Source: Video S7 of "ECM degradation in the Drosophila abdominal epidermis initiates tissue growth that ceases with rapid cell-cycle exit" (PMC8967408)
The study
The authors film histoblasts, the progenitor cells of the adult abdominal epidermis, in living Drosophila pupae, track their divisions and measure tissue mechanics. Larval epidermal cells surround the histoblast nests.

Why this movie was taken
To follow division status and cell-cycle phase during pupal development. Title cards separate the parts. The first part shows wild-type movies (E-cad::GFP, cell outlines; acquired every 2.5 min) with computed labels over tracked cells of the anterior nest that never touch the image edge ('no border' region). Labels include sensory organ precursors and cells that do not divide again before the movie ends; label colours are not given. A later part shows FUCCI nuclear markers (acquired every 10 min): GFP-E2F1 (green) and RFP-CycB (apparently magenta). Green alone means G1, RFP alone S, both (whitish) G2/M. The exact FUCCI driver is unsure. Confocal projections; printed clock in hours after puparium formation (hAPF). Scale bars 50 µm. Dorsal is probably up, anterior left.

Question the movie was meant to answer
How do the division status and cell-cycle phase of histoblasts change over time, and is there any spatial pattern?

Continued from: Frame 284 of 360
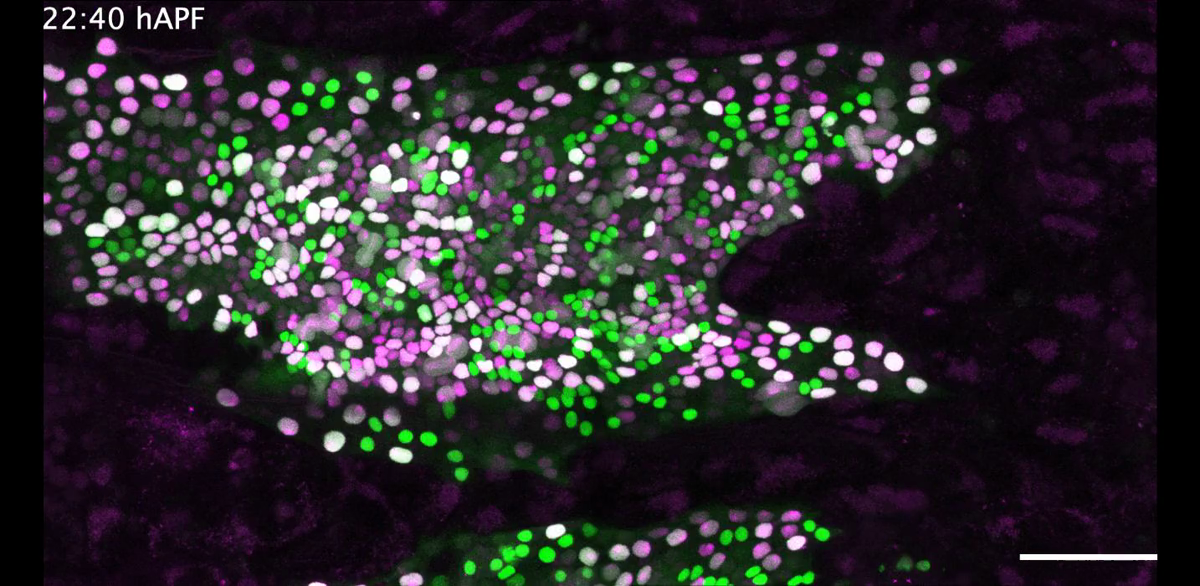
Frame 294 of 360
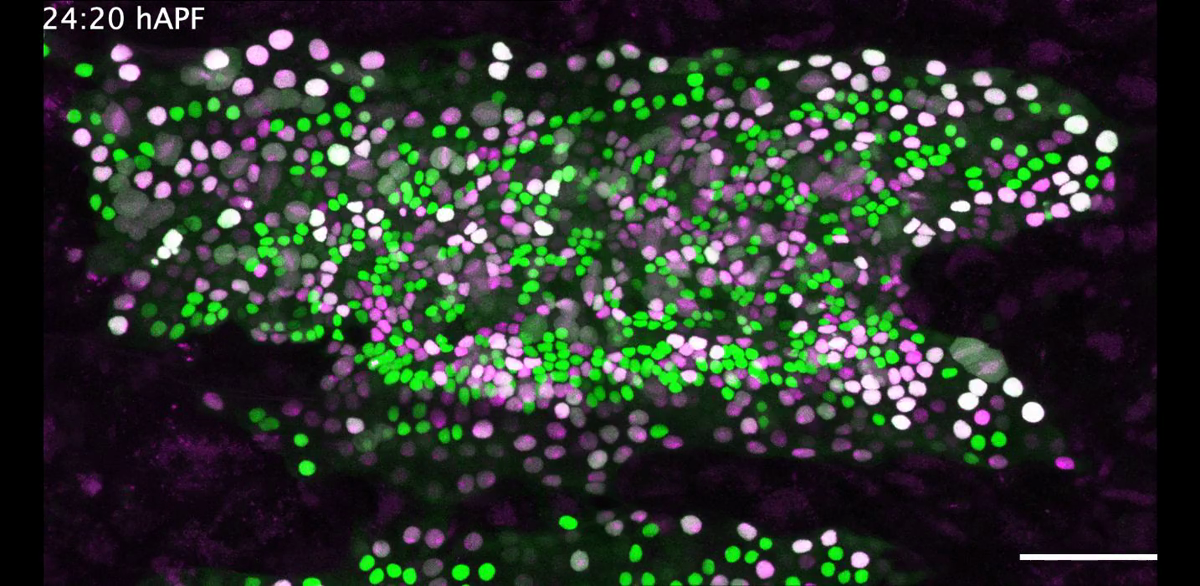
G1 is now a common state across the nest, although many histoblasts still occupy S and G2/M. GFP-only nuclei increase from 22:40 to 24:20 hAPF and concentrate in a compact band along the side facing the sparser cells derived, probably, from the smaller nest. The transition across that band suggests regional bias, perhaps from compartment identity or shared division timing. The wild-type pupae show only scattered arrest at these ages, so most G1 cells are probably pausing before another S phase.

Divisions feed this pool: a cell at the tip of the arm nearer the band becomes enlarged and diffuse by 23:10, as in mitosis, and GFP-only nuclei appear near the tip by 23:30.

Many leading cells instead keep large, double-positive nuclei for over an hour, suggesting prolonged G2 at the front while they spread. Both arms advance, but the notch between them advances at least as far. Larval tissue ahead shifts the same way, so displacement, by pushing or drift, probably accompanies replacement.

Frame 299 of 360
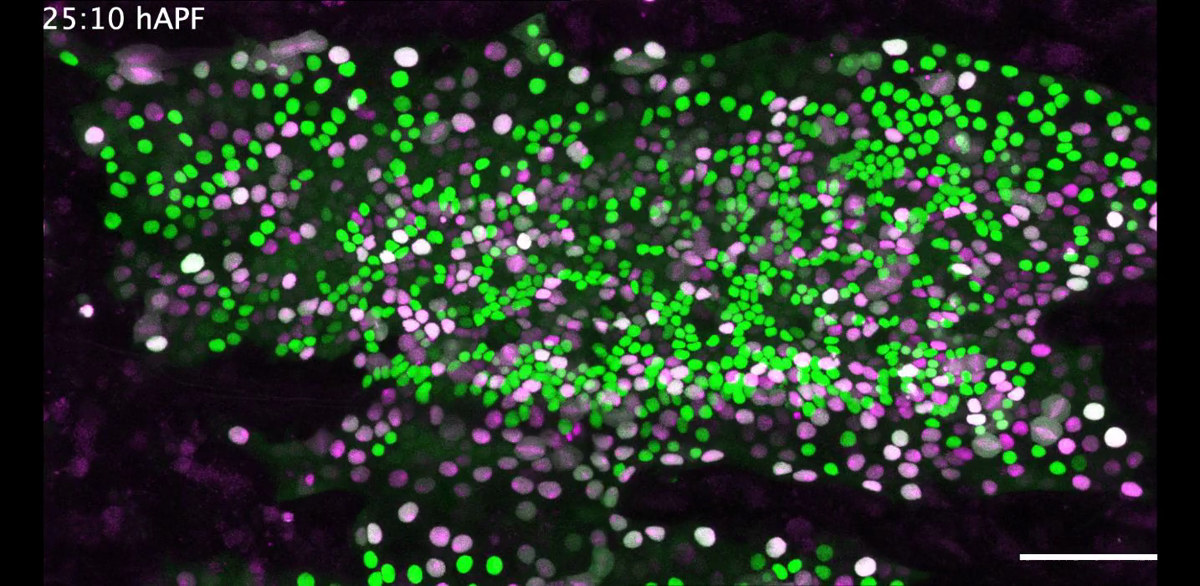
The front cells that had waited in G2 are now dividing, and some daughters pass through G1 very quickly. At the edge of the arm nearer the band, two adjacent mitotic cells give way within ten minutes to four GFP-positive nuclei. Their GFP fades by 24:50-25:00 and is nearly gone at 25:10. This fits CRL4-Cdt2 destroying GFP-E2F1 as S phase begins, with RFP still scarce after mitotic degradation. G1 there therefore lasts only about 20-40 minutes, which strengthens the view that many G1 cells here are pausing rather than arresting.

Along the other arm's outer margin, more mitotic cells appear and GFP-only nuclei largely replace the double-positive ones. At the tip nearer the band, two more large G2 nuclei enter mitosis only at 25:10 and two still wait, so entry into mitosis is only loosely coordinated. G1 looks more widespread overall, but its length probably varies between cells.

The arms and the notch all advance, displacing or replacing larval territory. On its other side, the sparser nest makes contact with the nest of the next segment, narrowing the larval tissue between the segments.

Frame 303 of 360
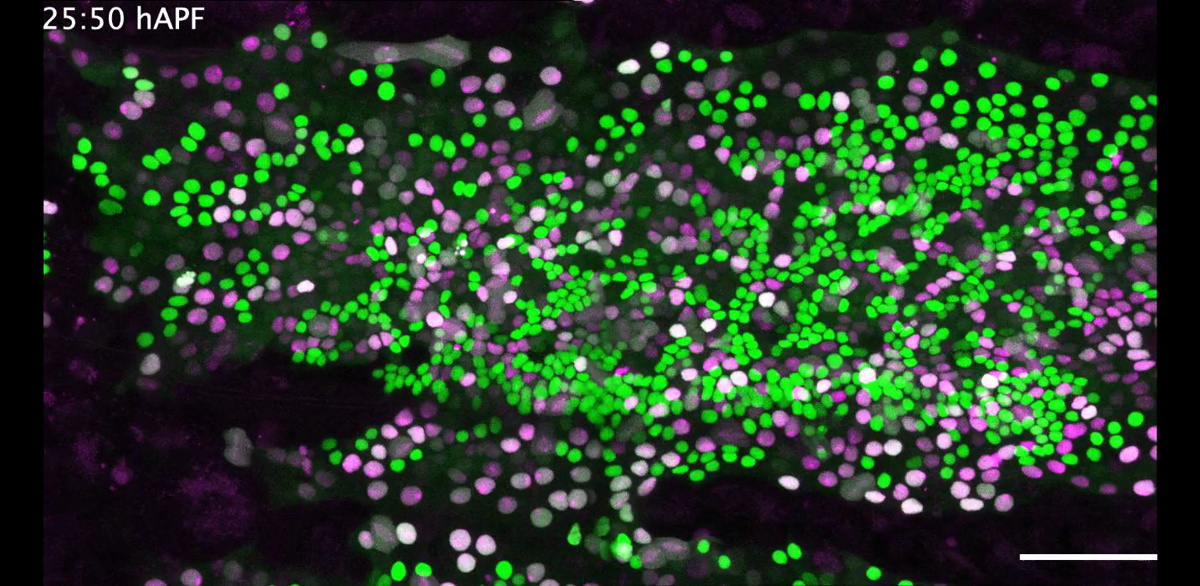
Division cohorts are feeding the G1 pool, while other cells move straight on through S phase. Near the base of the arm closer to the band, a patch of double-positive nuclei and diffuse mitotic cells becomes a compact cluster of small GFP-only nuclei by 25:50 hAPF. Around the notch and in that arm, dim nuclei instead gain RFP together with little GFP, consistent with CycB building up during S. That supports the earlier reading of a brief G1 in the leading cells.

By contrast, many well-spaced nuclei along the other arm's outer margin stay GFP-only for the full 40 minutes, so G1 length differs by region; whether they have arrested cannot be told yet. Farther along that margin, two neighbouring G2 nuclei persist until 25:40, then both become diffuse within ten minutes, suggesting near-simultaneous mitotic entry.

The notch narrows and leaves the field as the tissue shifts, so complete closure is not established. One bright G2 nucleus elongates, then turns granular, possibly a dying cell.

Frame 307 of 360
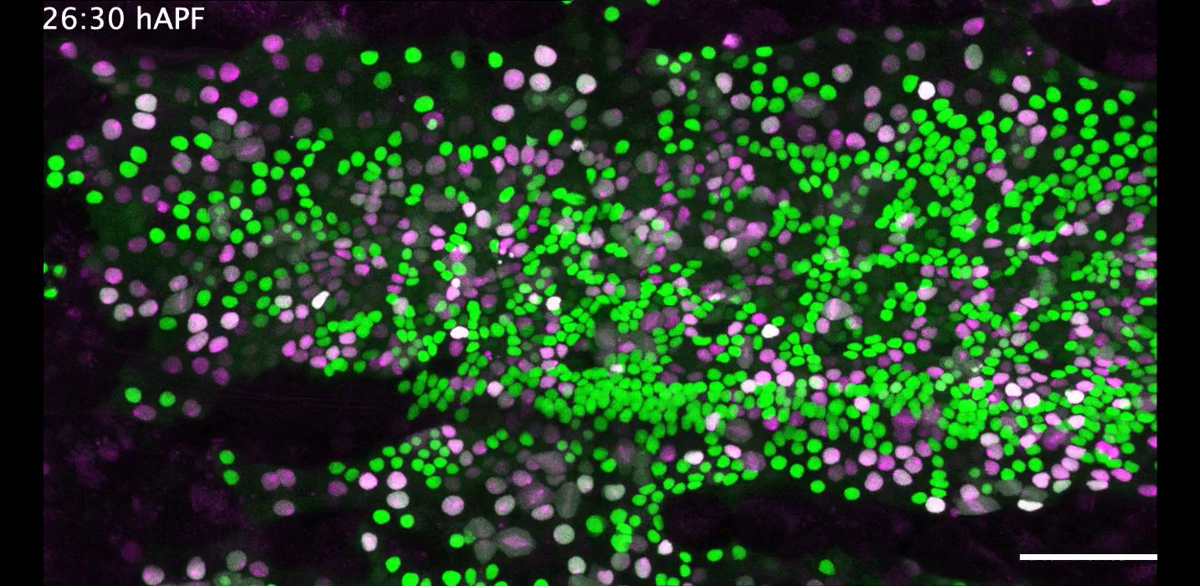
Individual divisions now show the handover from G2 to G1. In the dorsal part of the nest, a short chain of enlarged cells with diffuse reporter is present at 26:20 hAPF, each crossed by a brighter stripe (probably spindle or aligned chromosomes). Within ten minutes it gives way to small, dim GFP-only nuclei. CycB has been destroyed there, as expected when APC/C acts at mitotic exit, while GFP-E2F1 is probably still returning to the new nuclei. The chain suggests that neighbours enter mitosis together, through kinship or a local cue.

Beside these cells, toward the base of the arms that have now moved out of the field, broad groups of well-spaced nuclei stay GFP-only throughout, and the band facing the sparser nest becomes denser and more continuous. These are good candidates for long G1 or arrest, but 40 minutes cannot separate the two. The free margin at the opposite, probably ventral, end of the nest behaves differently: several GFP-only groups give way to RFP-rich or double-positive nuclei, so at least some of those cells were only passing through G1. About 70% of classified nuclei are GFP-only on the dorsal side but under half at the ventral end, so G1 accumulates first dorsally here. The sparser nest also divides, adding small G1 clusters.

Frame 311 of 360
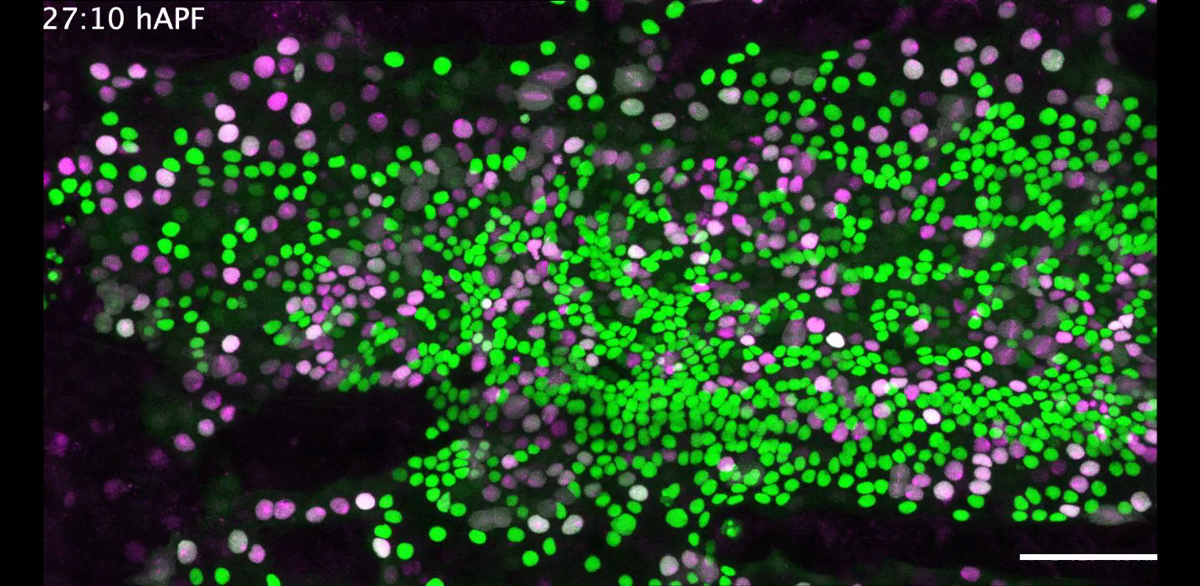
The nest now splits into cells holding a long G1 and cells still delivering divisions. In the dorsal part, near the base of the arms, a broad sheet of well-spaced nuclei stays GFP-only from 26:30 to 27:10 hAPF, already as long as the longest G1 seen at the front. This is the age when wild-type arrest rises steeply, so many are probably post-mitotic, though a longer watch is needed.

Divisions still add to this pool: posterior to that sheet, diffuse mitotic cells at 26:30-26:40 give way by 26:50 to a tight ring of GFP-only nuclei that remains at 27:10. GFP-only nuclei also replace many RFP-bearing ones on the band's side facing the sparser nest. Meanwhile, neighbouring G2 nuclei at the ventral free margin become diffuse by 27:10, probably entering mitosis.

A few isolated, very bright double-positive nuclei persist throughout among G1 neighbours. These could be SOPs held in G2, but no SOP marker confirms it.

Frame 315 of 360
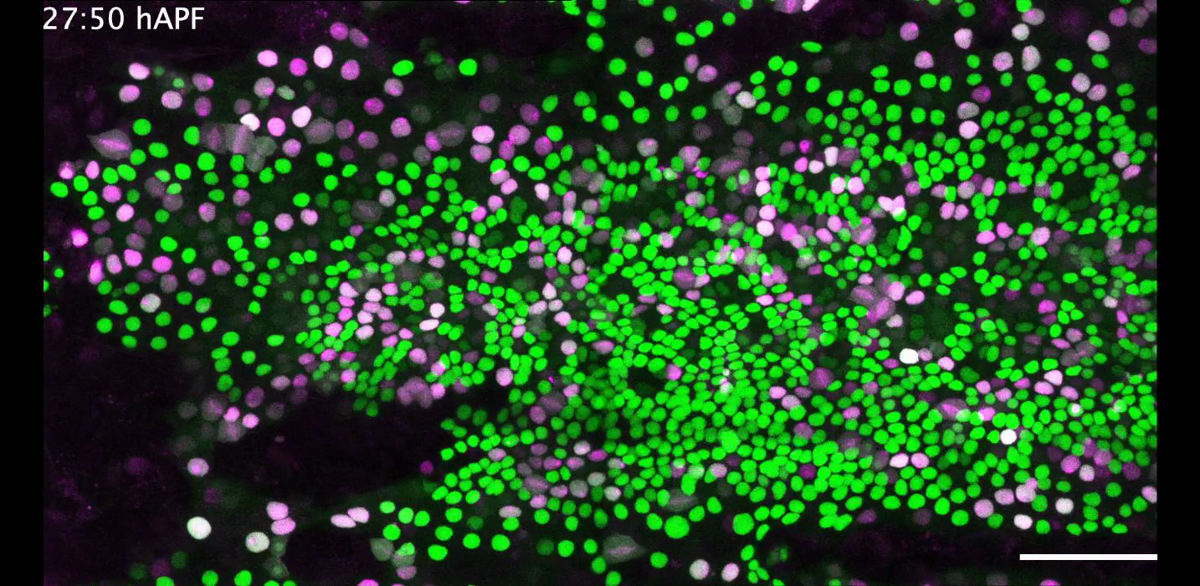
The G1 pool keeps growing, and its G1 phases look long. In the dorsal sheet, the patches still in view have been mostly GFP-only from 26:30 to 27:50 hAPF, well beyond the fast 20-40 minute G1. Arrest becomes more likely there, though individual nuclei are not tracked and part of the sheet slides dorsally out of the field.

Beside this sheet, divisions continue in bursts: a group of diffuse mitotic cells at 27:10 gives way within 10-20 minutes to small, dim GFP nuclei, some still weak at 27:50. Those could be slowly rebuilding GFP-E2F1 or already losing it on entering S. Other nuclei along the sheet's edge gain RFP and become double-positive, so cycling and long-G1 cells remain interspersed.

The ventral free margin follows the same sequence. Diffuse cells there at 27:10 are replaced by GFP-only nuclei, while two further patches near it turn diffuse by 27:50. One intensely double-positive nucleus persists among G1 neighbours, still compatible with an SOP held in G2.

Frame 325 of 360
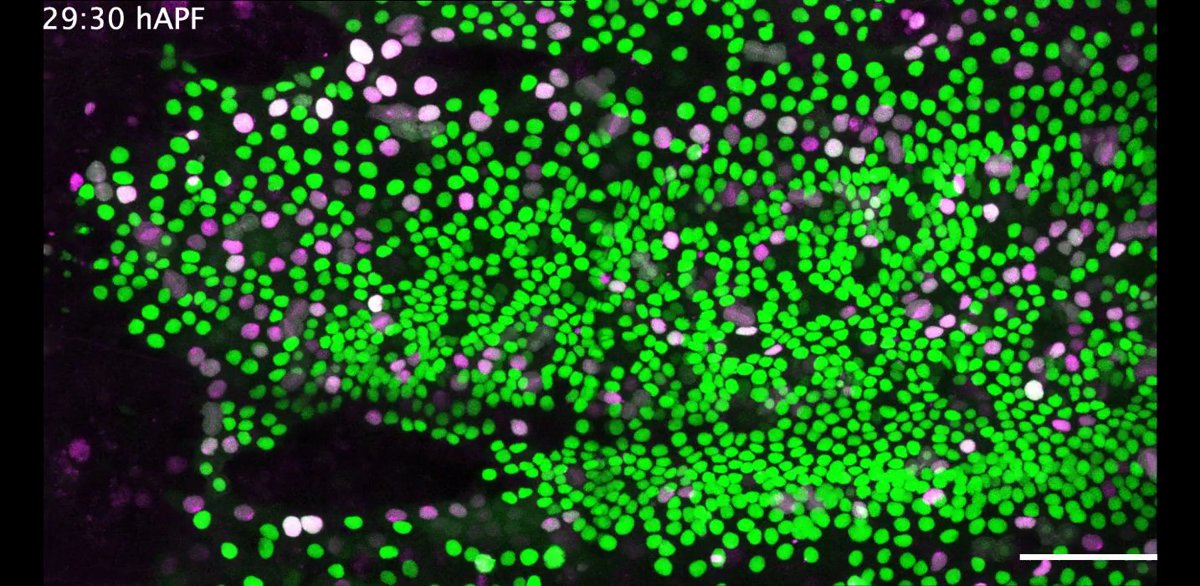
The histoblasts are now passing through their final bulk of divisions and settling into G1. Between 27:50 and 29:30 hAPF, GFP-only nuclei rise from about two-thirds to four-fifths of classified nuclei. In a cluster just anterior to the enclosed larval gap, double-positive nuclei turn diffuse around 28:20-28:40, and GFP-only nuclei largely replace them by 29:00; the ventral tip follows by 29:30. This matches the age when most wild-type cells acquired the arrested label, so together the two datasets favour exit into G1 after a last mitosis rather than arrest in G2, although these nuclei are not tracked.

Exit remains incomplete. Large G2 nuclei persist along the anterior margin of the nest's ventral half, with mitotic cells among them, and scattered RFP-bearing cells remain elsewhere. One very bright, isolated double-positive nucleus stays in that state for the full 100 minutes, strengthening the case for a G2-held SOP without proving it.

That nucleus moves about 45 µm dorsally while cells near the ventral tip move only about 10 µm, so the nest is probably stretching along its dorsoventral axis as well as drifting.

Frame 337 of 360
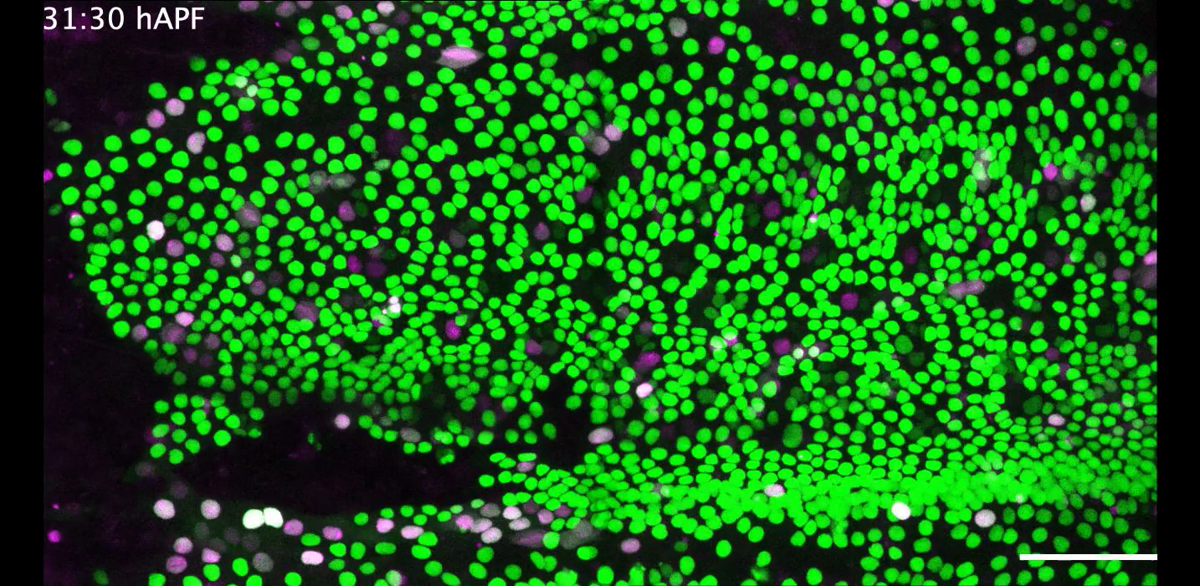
Most histoblasts have now settled into G1, and the late-dividing margin has largely joined them. Along the anterior margin of the ventral half, large G2 nuclei hold until about 30:10 hAPF, turn diffuse and striped as in mitosis by 30:30-30:50, and are mostly replaced by GFP-only nuclei by 31:30. This tail matches the age when about nine-tenths of the wild-type label had become arrested, and about nine-tenths of classified nuclei here are GFP-only too.

The isolated bright G2 nuclei behave differently. Inside the long-G1 sheet, several wait until about 31:00 and then turn diffuse one after another; one leaves two small paired nuclei. A G2 hold followed by division, surrounded by resting neighbours, strengthens the SOP interpretation. Dim, spaced RFP-only nuclei also appear there, perhaps SOP-lineage daughters re-entering S phase, though they are not traced.

Exit also lags in the sparser tissue across the larval gap. Nuclei facing the gap gain RFP, and one G2 pair persists for the full two hours, so cycling continues there.

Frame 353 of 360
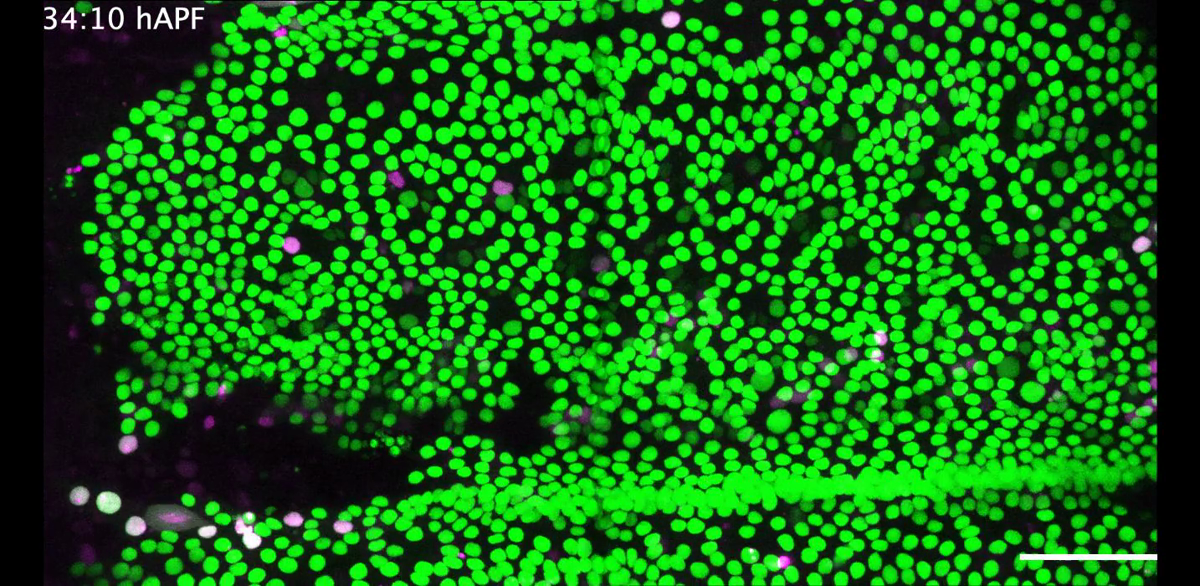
Proliferation has almost ended, and the epidermis is now a nearly uniform G1 sheet, with about 97% of classified nuclei GFP-only. The last double-positive nuclei on the anterior margin of the ventral half disappear between about 32:20 and 33:20 hAPF, leaving GFP-only neighbours. The dorsal sheet seen at 26:30 has long since slid out of view, but the patches now in its place can be followed back: most have been predominantly GFP-only since between 28:10 and 30:10. Four hours or more without a general return to S makes durable G1 arrest far more likely than a long pause, although individual nuclei were not tracked.

Inside the sheet, spaced RFP-bearing cells keep cycling after their neighbours stop. Some turn diffuse around 33:20-33:40, as in mitosis, and most have lost RFP by 34:10, leaving dim or enlarged GFP nuclei at several sites. These are probably SOP-lineage cells on their own division programme.

The tissue across the larval gap lags only along that gap: its other cells are mostly in G1, but this row stays double-positive, and one cell is enlarged and diffuse at 34:10. The gap closes from its inner end, while the ventral tip barely advances and its nuclei pack closer.

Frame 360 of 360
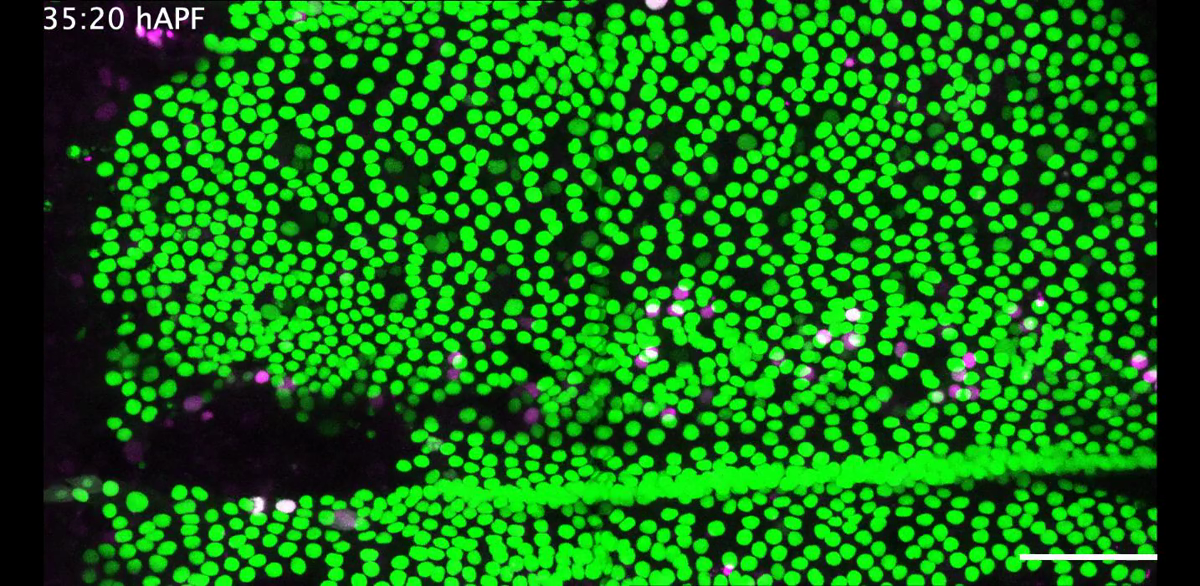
The histoblasts end the movie as a G1-arrested epidermis, with division confined to a few late cells and probable bristle lineages. The lagging row along the larval gap finishes its divisions: several double-positive nuclei there give way to GFP-only ones between 34:10 and 35:20 hAPF, with enlarged, diffuse cells appearing in succession, leaving about two bright G2 nuclei and one or two diffuse cells.

In the sheet, the isolated RFP-bearing nuclei toward the ventral end lose RFP, one after turning diffuse. Nearer the posterior band of packed nuclei, small groups instead brighten steadily, and RFP-rich nuclei sit directly beside double-positive ones. This fits SOP-lineage daughters passing through S into G2 at different times, although no lineage marker confirms it.

The unchanged GFP-only majority supports stable G1 exit after a nearly shared last division, with regional stragglers. The gap's inner end narrows further but stays open, so coverage is still incomplete; closing it probably relies mostly on spreading and rearrangement.

